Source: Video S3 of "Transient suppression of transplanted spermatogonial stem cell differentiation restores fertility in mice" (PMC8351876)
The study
The authors transplant spermatogonia from donor mice into the seminiferous tubules of mice lacking their own germ cells, and follow what individual donor cells and their descendants do over time.

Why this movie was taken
It is part of the intravital imaging of donor cells soon after transplantation. Testis cells from GFRα1-EGFP pups (5-7 days old) were injected into tubules of 3-month-old Kit W/Wv hosts. GFP (shown in grey, bright) reports GFRα1-expressing undifferentiated spermatogonia, which can be single cells or groups joined by intercellular bridges (syncytia). The testis of the anaesthetised host was filmed by epifluorescence, one frame per 30 min, for about 4 days starting 4 days after transplantation. Single panel; the clock shows elapsed day:hour:minute. No scale bar is visible in the frames checked.

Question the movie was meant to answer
How do GFP-positive donor cells, and any groups they belong to, behave over several days in the host tubule?

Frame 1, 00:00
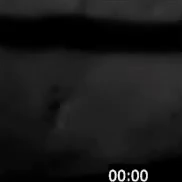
The host seminiferous tubules are a nearly empty niche. In Kit W/Wv testes, defective KIT signalling leaves almost no germ cells, but the Sertoli cells, basement membrane and peritubular cells remain able to support donor cells. Donor spermatogonia injected into the lumen must pass between Sertoli cells to reach the basal layer. There, GDNF from somatic cells is known to act through GFRα1 and its co-receptor RET to sustain the undifferentiated state. When these cells divide, cytokinesis is often incomplete, so daughters stay joined by bridges as a syncytium; in intact testes, syncytia can also break into smaller units. Filming from day 4 after transplantation therefore tests whether settled cells migrate, divide, stay connected, fragment, differentiate or die. Loss of GFP alone could mean differentiation, death or movement out of focus.

At this moment the tissue shows no unmistakable GFRα1-EGFP-positive cell. Two tubules, probably neighbours, give only weak background, and the dark strip between them is probably the intertubular space. A faint elongated patch in the larger tubule, beside darker spots, could be a dim donor cell or host autofluorescence. Donor cells may be absent from this segment, or out of focus, or too weak in GFP to detect, so colonisation here cannot yet be judged.

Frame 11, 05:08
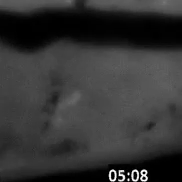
The faint patch beside the dark spots now looks more like a GFRα1-EGFP-positive donor cell, or a small group, that has stayed in the tubule. At first its lower end was the more visible part. Within about an hour signal appeared at the upper end, and by 05:08 this is a distinct oblong body, with a weaker spot below joined to it by a faint arc. A spermatogonium extending or crawling along the basal layer could produce this within hours, as could two bridged cells coming into view one after the other. The image cannot resolve a bridge, and no division is visible.

The signal dims at about 03:39 and returns by 04:08, while the whole tubule and its neighbour brighten overall. Focus or illumination therefore explains much of the gain, so it is not evidence that the cells raised GFRα1 expression. Autofluorescent host tissue remains possible; sustained displacement relative to the dark spots would argue for a motile donor cell.

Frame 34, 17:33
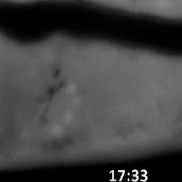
The GFRα1-EGFP signal now behaves like a small group of living donor spermatogonia: it changes shape over hours while staying in the same stretch of tubule, which makes host autofluorescence less likely. The group draws into a compact, two-lobed cluster by 07:09 and a curved body by 09:09, a little farther from the dark spots. It then stretches into a column by 12:03, and by 13:33 separate bodies are visible. At 17:33 about four form a loose chain, spread most widely at the lower end.

Crawling along the basal layer, probably by actin-driven protrusion, could pull the cells apart while bridges keep them joined, as in a four-cell syncytium. Alternatively, a two-cell group may have divided synchronously, but no rounding or cleavage is caught, and sharper focus may simply have resolved cells already present. Gaps between bodies do not prove fragmentation, because thin bridges would be invisible here. GFP dims at 15:33 without the cells disappearing, so loss of GFRα1 expression cannot be inferred.

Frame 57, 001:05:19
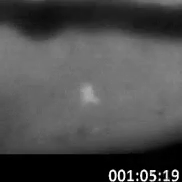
The GFRα1-EGFP donor cells gather from an open chain into one compact cluster, but they do so in several rounds, showing that spreading within this group is reversible. At 19:32 about four bodies form a clear arc, and by 21:33 they have drawn into an upper and a lower pair with a gap between them. The pairs close that gap by 23:03, reopen into about three separate bodies at 23:33 and day 1, 00:03, and meet again as a short oblique body at 01:19. That body still flexes into an S at 01:49 and two touching parts at 02:19. Only from about 02:49 do the cells stay tightly packed, through 05:19.

Intercellular bridges may have held the cells together while they crawled, so the gaps need not have been breaks. Free motile cells that meet and adhere would look similar. No division is visible, and cells can no longer be counted, so neither loss nor gain of a cell is excluded. The brighter GFP probably reflects overlapping cells and focus more than higher GFRα1 expression, but its persistence argues against differentiation so far. Net migration is uncertain because the tubule shifts and the dark landmarks fade.

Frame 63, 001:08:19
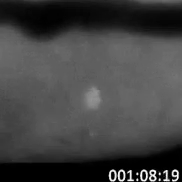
The GFRα1-EGFP donor cells remain gathered and now round up as one body, so the compact state has lasted about five and a half hours since day 1, 02:49. The cluster is still reshaping its edge: the single foot at its lower end at 05:19 becomes two by 05:49. These persist through 06:49, then shrink, leaving a column at 07:19 and a smooth oval by 08:19. The feet could be protrusions probing the basal layer and then withdrawn, or whole cells shifting within the group. Close contact does not show whether bridges join the cells.

Rounding can also precede mitosis, but no cleavage or increase in cell number is visible, and individual cells cannot be resolved. Against the tubule edge and the faint spot below, the cluster moves by less than its own width, so any migration is slight. GFP weakens after 07:19 together with the tubule background, which gives no evidence that the cells are losing GFRα1 expression or dying.

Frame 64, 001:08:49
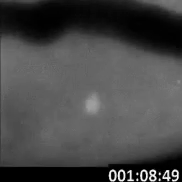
The GFRα1-EGFP donor cells stay together as one compact body, extending the gathered state to about six hours. The main change is in the host tubule, which tilts or bends so that its upper wall slopes steeply on one side. The cluster shifts in roughly the same direction as the nearby walls, so it is probably carried with the tissue and this is not evidence of crawling. Peritubular myoid cells can contract tubules, but testis settling or refocusing during intravital imaging could explain this single step equally well.

The cluster's upper end now tapers while its lower part stays rounded, which may be slight reshaping or a change in focal plane; no cleavage or separation is visible. The faint spot below it is no longer detectable, and a small bright point appears far along the tubule. Neither can be identified as a donor cell, so these changes do not show that a cell left the group, died or arrived.

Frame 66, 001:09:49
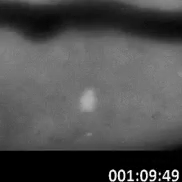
The GFRα1-EGFP donor cells remain one compact group, now for about seven hours, with only modest reshaping. The tapered upper end seen at 08:49 persists, so it is probably a real feature. At 09:19 it sits as a narrow lobe on a rounder lower body, and by 09:49 the two blend into a slightly longer wedge with a broad base. A cell or protrusion shifting within the group could produce this, but no cleavage or separation is visible.

The host tubule keeps its tilt through 09:19, then largely flattens by 09:49, and the cluster shifts with it. This reversal favours passive carriage by the tissue over crawling. A small spot reappears below the cluster, probably the one lost from view at 08:49. Its return as the tissue moves and brightens suggests a focus change rather than a cell shed by the group, and the brighter background likewise means the stronger GFP is not evidence of higher GFRα1 expression.

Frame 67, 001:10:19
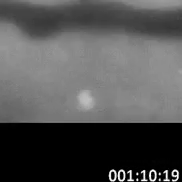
The GFRα1-EGFP donor cells remain one compact group, now about seven and a half hours after packing together, and the group has become shorter and rounder. The upper taper that had persisted since 08:49 is gone. The wedge with its broad base becomes an oval slanting the opposite way, so the taper was temporary. A cell or protrusion drawing back into the group would fit this, although softer focus could also blunt the outline. No cleavage or separation is visible.

The cluster also shifts slightly against the notch in the tubule wall and a small bright point farther along the tubule, by much less than its own width. That could be local crawling, but reshaping or tissue distortion is enough to explain it. The lower contrast gives no evidence of falling GFRα1 expression, because haze brightens even the intertubular space. The small spot below now lies outside the cropped field, so its fate is unknown.

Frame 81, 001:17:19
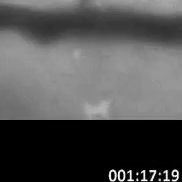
The GFRα1-EGFP donor cells end their compact phase after about nine hours and spread again while staying in contact. They are still a rounded oval at 11:19, but by 12:19 to 12:49 a pointed lobe extends along the tubule. By 16:19 the group is a broad block, and at 17:19 it has a notched upper edge with horn-like corners and narrow extensions below. Cells crawling apart while bridged or adherent would explain this, as would protrusions from a still-packed group. Cells could also have divided during the packed, rounded phase, but no cleavage is visible and cells cannot be counted. The field edge trims the group's lower side for most of the time from about 12:19, most heavily between 13:19 and 15:19.

The leading side advances farther from the wall notch than the trailing side, so this is mostly directional spreading with slight net displacement. The tubule tilts at 16:19 and recovers by 17:19, yet the spread persists, so tissue bending is not the whole cause. A faint spot near the upper wall, detectable since 11:19, could be another donor cell or host autofluorescence.

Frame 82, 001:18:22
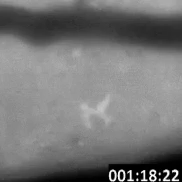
The GFRα1-EGFP donor cells are now stretched into an open, four-armed group held together at its centre, so spreading has continued without visible separation. The horn-like corners and lower extensions of 17:19 resolve into two elongated parts joined by a thin oblique strand. The arm farther from the wall notch reaches a little closer to the upper wall than before.

Four cells pulling outward while bridged would give this shape, and it fits the roughly four bodies counted on day 0. Two cells with long protrusions touching each other would look similar, and the strand could be a stretched cell body rather than a bridge. No division is visible.

The field edge had cut off the lower arms at 17:19, so the "broad block" then was partly truncation, and sharper focus now explains some of the apparent opening. The small spot below the group, probably the one lost earlier, is back in view beside a dark patch, and the spot near the upper wall stays put.

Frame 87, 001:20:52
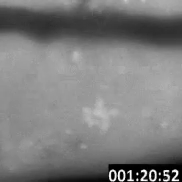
The GFRα1-EGFP donor cells pull their long arms back in and regroup as a broad, many-lobed cluster, so the open shape at 18:22 lasted only an hour or so. By 19:22 the part nearer the wall notch has shortened, its lower extension has thinned, and the opposite upper arm has swung sideways along the tubule. By 19:52 the two parts have drawn together and a new lobe rises near the centre. At 20:52 about five blunt lobes surround a partly filled middle.

Loss and regrowth of lobes within 30-60 minutes fits actin-driven protrusion, with cells staying bridged or adherent. Five lobes do not prove more than four cells: one cell can extend several protrusions, and no cleavage is visible. The group barely moves relative to the spots near the upper wall and below it, so the cells are reshaping in place rather than migrating. The stationary spot farther along the tubule fades in and out with focus, and its identity remains unknown.

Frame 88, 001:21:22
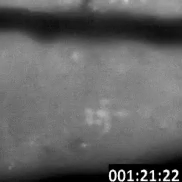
The GFRα1-EGFP donor cells are opening out again, and one part of the group now reaches away along the tubule. The side lobe that touched the cluster at 20:52 has become a longer, tapered body lying farther out, with a dim gap behind it. The upper lobe has also shifted sideways and narrowed at its base, while the rest still forms a connected, notched core. The spots near the upper wall and below the group barely move, so this outward step is not tissue drift.

One cell probably crawled outward, perhaps still tied to its neighbours by a thin bridge. A long protrusion with a swollen tip would look similar. The gap could be the start of fragmentation, but contrast is sharper now and an earlier gap, on day 0, closed again, so one frame cannot show a break. About seven parts can now be picked out, more than the four bodies of day 0. This raises the possibility that the cells divided while packed together, although some parts may still be lobes of one cell. The spot farther along has nearly faded, as it has before with focus.

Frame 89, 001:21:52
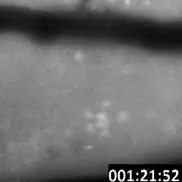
The outlying part of the GFRα1-EGFP group now looks more like a cell body than a protrusion: it draws in from a tapered shape to a rounded one while staying about as far from the core. Its outward step has therefore paused. The cell has probably withdrawn its extensions; rounding before mitosis is possible, but no cleavage is visible.

The rest of the group is loosening too. A clear gap now separates the upper body from the core, and the part nearer the wall notch resolves into two spots beside a brighter central column. Seven or eight parts are visible, and several are now rounded and apart from the core, so they look more like cells than lobes. That is about twice the day 0 count. In intact testes, the cells of a GFRα1-positive syncytium divide synchronously and incompletely, doubling its length [PMC4010676], so a four-cell unit may have become eight while it was packed. Gaps on two sides fit stretching of such a syncytium or early fragmentation, and thin bridges would be invisible against the background.

The tubule tilts again and the landmark spots shift with it, so the small displacements within the group cannot be read as migration.

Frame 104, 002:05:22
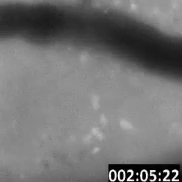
The GFRα1-EGFP donor unit now shows about twice as many cells as on day 0, and these cells first reconnect, then spread into their most open arrangement so far. By 22:53 the outlying cell has joined the upper body in an arch running back to the core, so the gaps at 21:52 did not mark lasting fragmentation. By day 2, 00:52, seven separate rounded bodies can be counted. They loosen by 01:53, and at 02:53 and 03:53 elongated parts still touch through narrow strands. At 05:22 roughly seven tapered bodies remain: one far toward the upper wall, one well to the side, and the rest nearer the lower spot.

These bodies trade neighbours for hours, which lobes of one cell would not do, and they look smaller than the day 0 bodies. The simplest reading is that a four-cell unit divided synchronously to about eight, probably during the packed phase of day 1. No cleavage is seen, however, and cells hidden on day 0 cannot be excluded. The repeated contacts fit active crawling limited by bridges or adhesion. True fragmentation is possible in the wider gaps, but bridges could have thinned below detection.

The tubule bends steeply after 02:53, carrying some cells passively, but spreading began earlier. The spot below the group keeps its distance from the wall spot, so it is probably a fixed landmark rather than a member.

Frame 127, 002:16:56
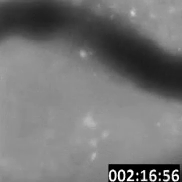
The GFRα1-EGFP donor cells give up their open arrangement, partly regather, and send one main body toward the upper wall while other members drop out of view. The upper body of 05:22 does not come back: from 06:22 it blurs and fades roughly where it stood. The wall spot dims over the same hours, so loss of focus is likelier than death. The outlying cell does return, merging with a neighbour into a slanting body by 09:22 and a hook at 10:56. By 12:56 this is a column reaching toward the upper wall, and from 13:26 a compact body that largely keeps its place through 16:56.

Meanwhile two cells gather on the other side of the lower spot and form a soft, elongated body by 12:26. Most of it vanishes between 12:56 and 13:26, just as the wall spot sharpens, so those cells have probably left the focal plane. Two small sharp bodies then lie between the compact body and the lower spot.

The wall and lower spots keep nearly constant separation from 09:22 while the main body moves between them, so its step is probably active crawling rather than tissue drift, although the tubule stays tilted. Fewer visible cells than at 05:22 need not mean cell loss: the compact body may hold several, and others are blurred. No division is visible.

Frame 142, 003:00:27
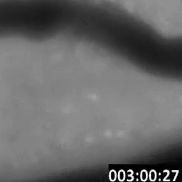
The GFRα1-EGFP donor group breaks its compact body into parts, and its members then disperse. The compact body broadens at 17:56 and has resolved into two by 19:26. One moves away from the lower spot toward the upper wall, while its fainter partner stays to one side. Over the same hours the two smaller bodies travel along the tubule as a pair, keeping close spacing as they leave the lower spot's side. The wall and lower spots hold nearly constant separation while both are visible, so this is probably active crawling.

A fifth body lies beneath the fainter partner from about 17:56. It swells into a diffuse haze after 20:26 while the pair stays sharp, so this cell may have left the focal plane, perhaps by lifting off the basal layer, or may be breaking up.

The pair's coordinated movement suggests a bridged two-cell unit. The group is therefore probably fragmenting into a pair and at least three single cells, with gaps open for about five hours; members that blurred earlier may lie outside this plane. Stretched, invisible bridges remain possible, as does division of the compact body between frames, although overlapping cells separating is simpler.

All signals dim by day 3, 00:27, including the wall spot, so focus loss is likelier than falling GFRα1 expression.

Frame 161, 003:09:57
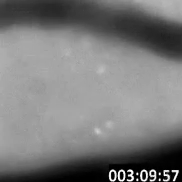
The GFRα1-EGFP donor cells now take separate courses: one single cell crawls on toward the upper wall, while the pair turns back toward the lower spot. The single cell advances steadily and cuts its distance to the wall spot by about 40 per cent, although that spot and the lower one shift together as the tubule flattens. This is therefore active migration, and it makes a bridge between this cell and the pair less likely.

The pair closes up by 03:27, then separates again with its axis turned across the tubule by 04:57. That fits two bridged or adherent cells pivoting around each other. From 06:57 the member nearer the lower spot dims and stretches into a faint band between its partner and that spot. By 08:57 the band hugs the spot's edge, and at 09:57 only the spot, now brighter, and the partner are distinct. The cell has most likely drawn up against the spot and overlaps it; shrinkage and death, loss of GFRα1-EGFP or leaving focus are also possible.

The single cell's fainter former partner and the diffuse fifth body are no longer detectable soon after 00:27, with the same uncertainty. The single cell's clearer signal from 01:57 supports focus loss as the cause of the earlier dimming. No division is visible.

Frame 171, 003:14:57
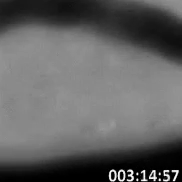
The traceable GFRα1-EGFP donor cells largely stop dispersing, and the upper single cell's course can no longer be followed. It is distinct at 09:57 but gone from that place at 10:57, when the wall spot looks clearer. It may have joined that spot, but this would mean covering in about an hour a distance that its steady advance makes unlikely. A faint patch near its old position from 12:27 onward suggests it may instead have left focus; death or loss of GFP is also possible.

Near the lower spot, the remaining distinct member of the pair holds its place. The two bodies keep similar spacing, blend into an elongated body around 13:27-13:57, then look faintly separate at 14:57. Contact or a protrusion would fit, but so would blur. The missing pair member does not clearly reappear, so its fate stays open.

The signals fade with the tubule background, the wall spot included, so focus or illumination is likelier than synchronous differentiation or death. No division is visible.

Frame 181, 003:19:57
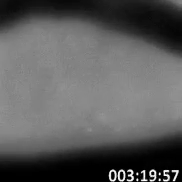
The GFRα1-EGFP donor cells near the lower spot draw together once more, then lose most of their signal. The two faintly separate bodies of 14:57 brighten side by side at 15:57 and become one bright body with a dim flank at 16:27, as if touching or overlapping. By 17:57 only a weak patch remains in almost the same place, and it is still faint at 19:57. That patch argues against the cells having crawled away.

Death or falling GFRα1 expression is possible, but a focus change is at least as likely, because the tubule shifts over these hours and different features sharpen as others fade. A rounded body brightens near the upper wall at 17:57 and 18:27, then fades again. Allowing for the tissue shift, it lies well away from where the wall spot should be and close to the upper single cell's last position, slightly nearer the wall. It may be that cell coming back into focus after moving little, though host tissue near the wall could look the same.

Because one of the two lower bodies was probably the lower spot, the dimming cannot be assigned to donor cells alone. From 17:57 a small point persists nearer the lower tubule wall, beside the weak patch. It could be a fragment of a dying cell, but host autofluorescence newly in focus would look the same. No division is visible.

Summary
Kit W/Wv tubules offer donor spermatogonia a nearly empty niche. Somatic GDNF, acting through GFRα1 and RET, is known to sustain undifferentiated cells, although GDNF is reported to be reduced in W testes that lack germ cells [PMC8282430]. Incomplete cytokinesis can keep sister cells bridged as a syncytium. Here a faint patch at 00:00 became recognisable as a reshaping donor group of about four bodies by 17:33. The group gathered, reopened and packed into one compact body by day 1, 02:49, staying packed for about nine hours. It then opened into a four-armed shape (day 1, 18:22), regrouped and loosened. By day 2, 00:52, seven separate bodies could be counted, and they spread widely by 05:22.

Some members then blurred out of view. A compact body with two smaller bodies alongside (day 2, 16:56) resolved by 19:26 into two separating bodies while the smaller two travelled as a pair and a fifth body turned diffuse. One single cell crawled toward the upper wall until day 3, 09:57. The traceable cells then faded. By 19:57 a weak patch and a small point of unknown origin remain. No cleavage was caught.

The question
The movie answers partly. The GFP-positive cells form a motile group that repeatedly gathers and spreads for over two days, largely in place. The group roughly doubles its visible number, probably by synchronous division, then probably fragments into a pair and at least three singles. The day 1 frames at 08:49 and 18:22 show the packed and open states; day 0, 17:33 against day 2, 00:52 shows the doubling; those from day 2, 16:56 to day 3, 09:57 show the separation. Independent movement for about 14 hours makes fragmentation likely, but the bridges are never resolved, so adherent cells parting remains possible. Final fates are unanswered: the last frames cannot separate death, loss of GFRα1 expression and loss of focus. One group cannot show how typical this behaviour is.

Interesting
1. Reversible gathering and spreading. Bridges or adhesion may restrain crawling cells until their hold fails. I am confident of the cycles, not of the mechanism. Filming with membrane and bridge (TEX14) reporters, with and without actin or adhesion inhibitors, would test it.

2. A moving pair and a departing single cell. Two cells kept close spacing and apparently pivoted while another crawled steadily away, so bridges may survive within fragments, or cues may differ locally. In intact testes GFRα1-positive syncytia fragment in varied patterns, including two singles plus a pair [PMC4010676]. Confidence is moderate. Cutting a labelled bridge by laser should uncouple the pair if bridges hold it together; imaging vessels and GDNF sources could test for guidance.

3. An apparent doubling, then loss from view. About four bodies became seven or eight across the packed phase, as expected if a four-cell syncytium divided synchronously while rounded together. Fewer were traceable afterwards, so expansion may be offset by death or differentiation, or the cells may simply leave focus. Confidence is moderate for the doubling and low for the loss, because overlap, the cropped field and focus hide both. A constitutive nuclear label, z-stacks, a death sensor and whole-mount staining of the same segment for GFRα1, KIT and cleaved caspase-3 would separate them.

